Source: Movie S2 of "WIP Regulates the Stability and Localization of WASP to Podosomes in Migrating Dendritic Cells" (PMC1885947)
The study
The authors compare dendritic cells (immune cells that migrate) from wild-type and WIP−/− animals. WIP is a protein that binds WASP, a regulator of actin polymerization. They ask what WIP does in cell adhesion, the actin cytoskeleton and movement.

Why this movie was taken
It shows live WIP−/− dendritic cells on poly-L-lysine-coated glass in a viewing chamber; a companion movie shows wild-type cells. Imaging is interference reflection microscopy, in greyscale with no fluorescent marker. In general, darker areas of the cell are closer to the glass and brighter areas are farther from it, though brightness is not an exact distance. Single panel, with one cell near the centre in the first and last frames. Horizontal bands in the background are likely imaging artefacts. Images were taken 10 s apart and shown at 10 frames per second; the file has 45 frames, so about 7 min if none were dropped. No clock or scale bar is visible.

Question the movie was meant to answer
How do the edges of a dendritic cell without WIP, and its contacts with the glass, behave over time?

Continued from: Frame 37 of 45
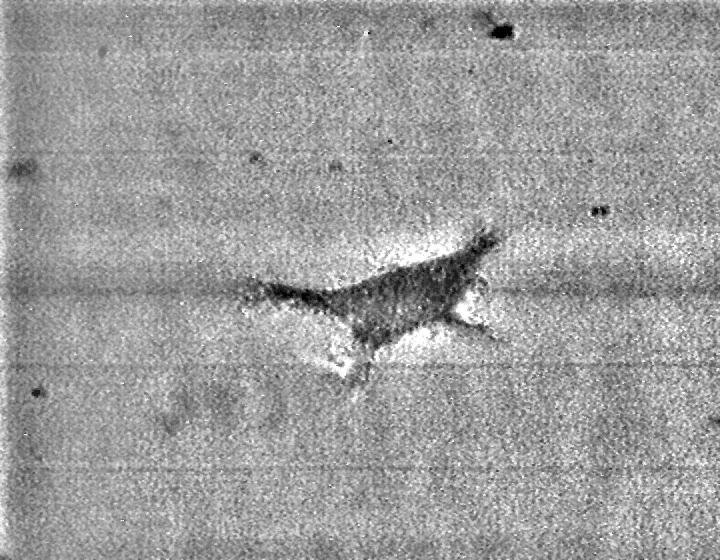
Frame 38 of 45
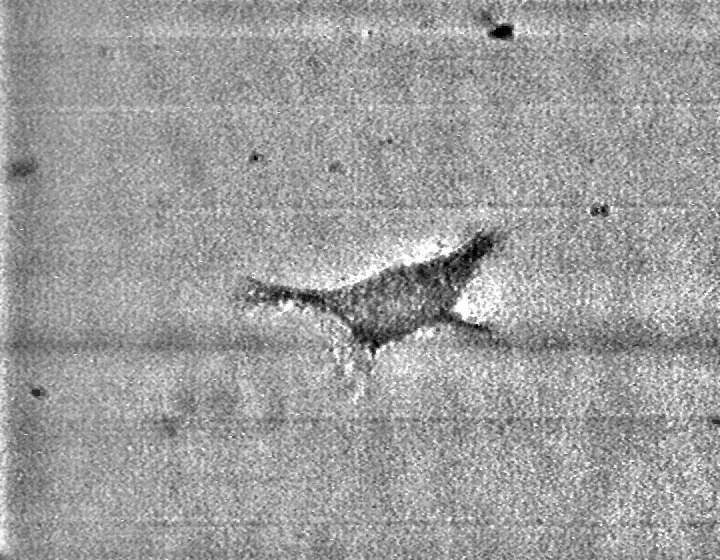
The cell takes down the sheet it had just raised at the pointed corner and regains contact at both arms. Within 10 s the bright lobe beside the corner breaks into thin streaks, leaving a sharper corner with a short dark spike. The ruffle has probably folded back or collapsed onto a few ribs and tethers, though a background band now crosses near the corner.

The recently extended arm still reaches into the area of its third fan, ending in a small fork, now that the band has left it. The gain suspected there was therefore probably real, and part of that sheet settled. Its paler shaft need not mean weaker attachment.

The opposite arm's frayed end fills in, becoming thicker and slightly longer, so its latest retreat was again brief. In the bay, curled folds give way to a rounded raised patch, probably a ruffle opening out above the glass. The thin process darkens along its inner part, but the band hides its tip. The body stays put.

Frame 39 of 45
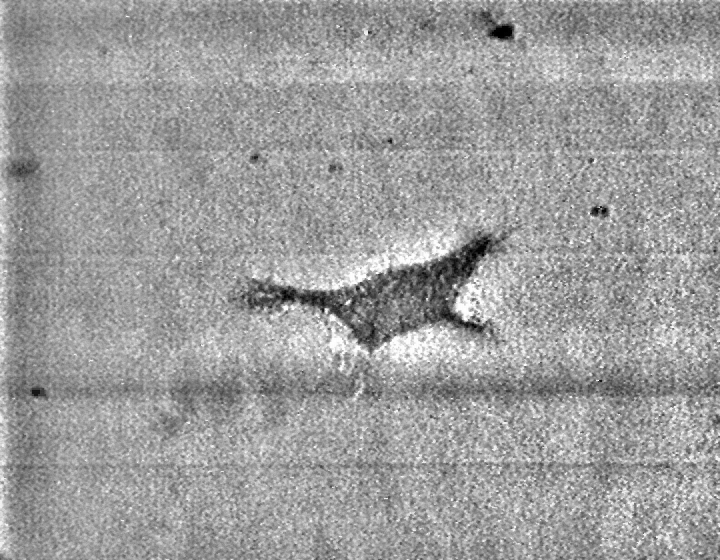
The cell widens its hold at the recently extended arm, so the sheet that fanned out there has probably gone on settling. Within 10 s the small fork at the tip fills into a broader, darker, speckled patch with about the same reach. No band crosses it, which strengthens the view that the third fan left some new contact. The patch is mottled, so attachment is probably uneven.

The opposite arm tapers again, its thick end giving way to a point with a fine line beyond, either a retraction fibre or a thin new spike. In the bay, the rounded raised patch becomes smaller and breaks up with dark specks, probably folds or brief touchdowns. The thin process, now clear of the band, has a dark inner part and a faint, slightly splayed tip, so its distal hold looks weak. The corner's short spike has mostly gone, but bright streaks still stand beyond the corner, the farthest on the strand's old path, so the sheet there has only partly withdrawn. The body stays put.

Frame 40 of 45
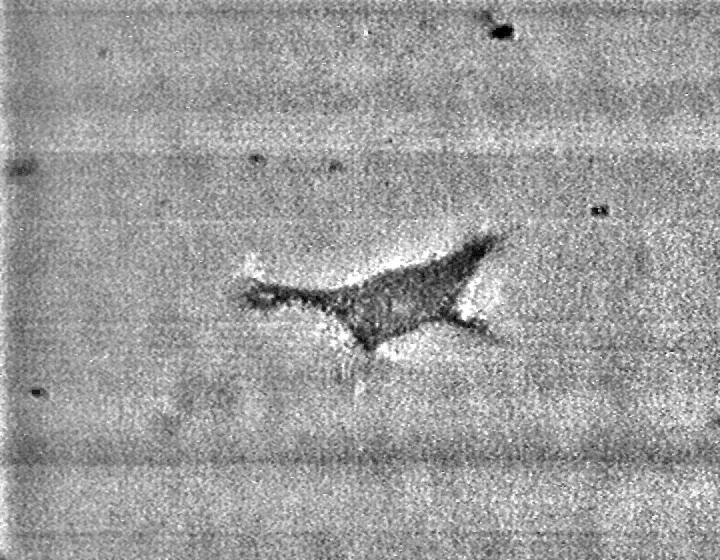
The cell begins to loosen part of the contact it had just widened at the recently extended arm. Within 10 s a bright gap opens inside the speckled tip patch, leaving dark strands around it, while raised membrane appears along one side. The middle of the patch has probably peeled off the glass as its edges hold, and a new ruffle may be starting here. The arm keeps its reach, so the third fan's gain survives only in part.

The opposite arm stays tapered and its fine line persists, slightly longer, which favours a thin new spike over a shrinking retraction fibre but does not settle it. The thin process draws its splayed tip into one faint, tapering end with slightly more reach. Beside it, the bay's raised membrane spreads outward and loses its dark specks, so those were not lasting footholds.

Fine streaks fan from the pointed corner toward the bright outer strand, which stays in place, so some membrane is still held out along that path. The body stays put.

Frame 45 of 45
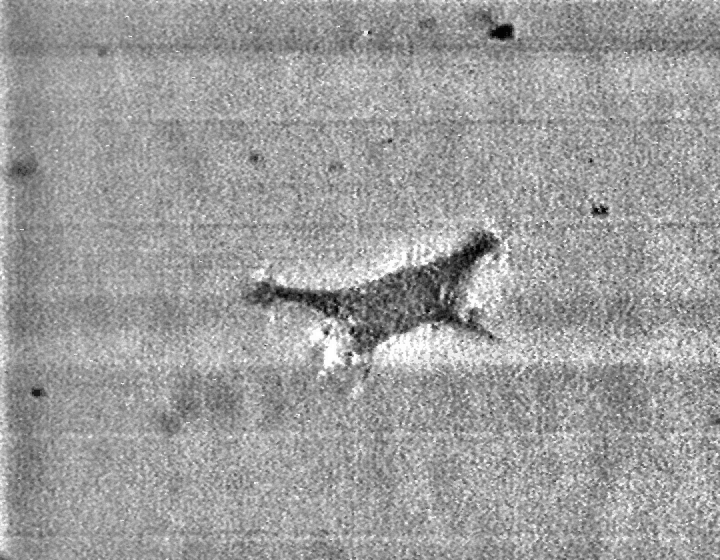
The cell ends the movie still trading small contacts at its edges, with its body held in place. The opposite arm loses its fine line within 10 to 20 s; its tip then blunts, frays into prongs and rounds off beside raised membrane, repeating its settling and peeling. At its base, narrow pale slits open in the close contact in the last 30 s, probably local lifting of the underside.

At the recently extended arm, the gap in the tip patch closes within 10 s as a ruffle rises beside it and then fades. The tip draws back slightly and ends as a mottled patch, still well beyond where it began. A rounded sheet between the pointed corner and the thin process swells and disperses within about 20 s. The corner strand keeps its bright outer end while its dark inner part fades and returns, and bright folds build beside it at the end. The thin process keeps its base while its outer half fades and darkens again.

Over about 7 min, this WIP-deficient cell still ruffles and attaches locally, but builds no lasting broad lamella or front. The wild-type cell in the companion movie instead advances by more than the initial length of its contact area within 4 min, detaching its tail behind it. In other work, WIP-null dendritic cells make random protrusions that collapse and hold on through stable focal contacts instead of podosomes (PMC3037472), so both unstable edges and inner contacts that fail to release could immobilize this cell.

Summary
This dendritic cell stays anchored by its body and narrow arms while its margin continually ruffles, touches down and peels away. Actin polymerization probably raises the sheets, and cortical tension and membrane folding probably help take them back. By about 20 s, fringed membrane fans beyond one arm; by 50 to 60 s, a narrow dark contact has reached into that area, about a tenth of the cell's span farther out. That gain is then given up in small steps, and by 260 s the tip is back where it began. A large rounded sheet lifts between the corner and the thin process at 90 to 100 s and collapses without settling. At 120 s the opposite arm gains a broad end, wider but no longer, that lasts under 30 s; at about 310 s it puts out fingers that hold for roughly half a minute. At the pointed corner, a sheet yields a fine strand by 260 s, which later fades and reappears. The first arm launches further fans at about 300 and 340 s. The former leaves no longer foothold; the latter leaves a mottled contact patch by 380 s, which partly opens, refills and is still largely held at the end. The thin process lengthens, shortens and bends but keeps its base. At 440 s the body is almost where it began, so edge activity has produced little net movement.

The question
The movie answers the descriptive question clearly for this one cell. Without WIP, its edges remain active, but most protrusions fold back or settle only as narrow or patchy contacts. Frame 13 shows a broad, brief contact; frame 27 a fine strand at the corner; frame 35 an unattached fan; and frame 45 a similar body position without a lasting broad lamella or front. Some contacts persist, so adhesion is not abolished. The wild-type cell in the companion movie behaves differently: it spreads a broad, speckled dark contact at one front, moves by more than the initial length of its contact area within 4 min and leaves detached strands behind its tail. That contrast supports a role for WIP in turning protrusion into directed movement, but it is one chosen cell of each genotype. Interference contrast also does not identify podosomes, integrins or actin, and poly-L-lysine may support attachment. Other work reports that WIP-null dendritic cells lose podosomes, make random protrusions that collapse, and form firm focal contacts that do not turn over with the edge (PMC3037472); this movie fits that account without showing those molecules.

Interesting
1. The same arm tip launches fans repeatedly (frames 3, 31, 35), while other edges ruffle too. It may keep a local polymerization signal, perhaps through Rac and the WAVE complex, which drives actin protrusions separately from WASP; in Dictyostelium, losing WASP lets active Rac appear at the rear (PMC6926487), which could suit a cell with no single front. The recurrence is clear; the mechanism is a guess. Rac biosensors, with WAVE or Arp2/3 inhibition, would test it.

2. The corner strand returns along nearly the same path (frames 27, 45). A tether or adhesive residue left on the glass may guide re-attachment, though ruffles could hide a continuous strand. Confidence is moderate. Membrane labelling with simultaneous TIRF and interference imaging would distinguish these.

3. Inner contacts persist while tips turn over, and the margin between arms stays concave. Opposing arms may hold the cell in a tug-of-war, inner contacts may be focal contacts too stable to release, or polylysine may simply pin it. Stability is clear; tension is uncertain. Laser-cutting one arm, inhibiting myosin II, staining the same cell for vinculin and beta-2 integrin, and comparing fibronectin with polylysine in both genotypes would test this.

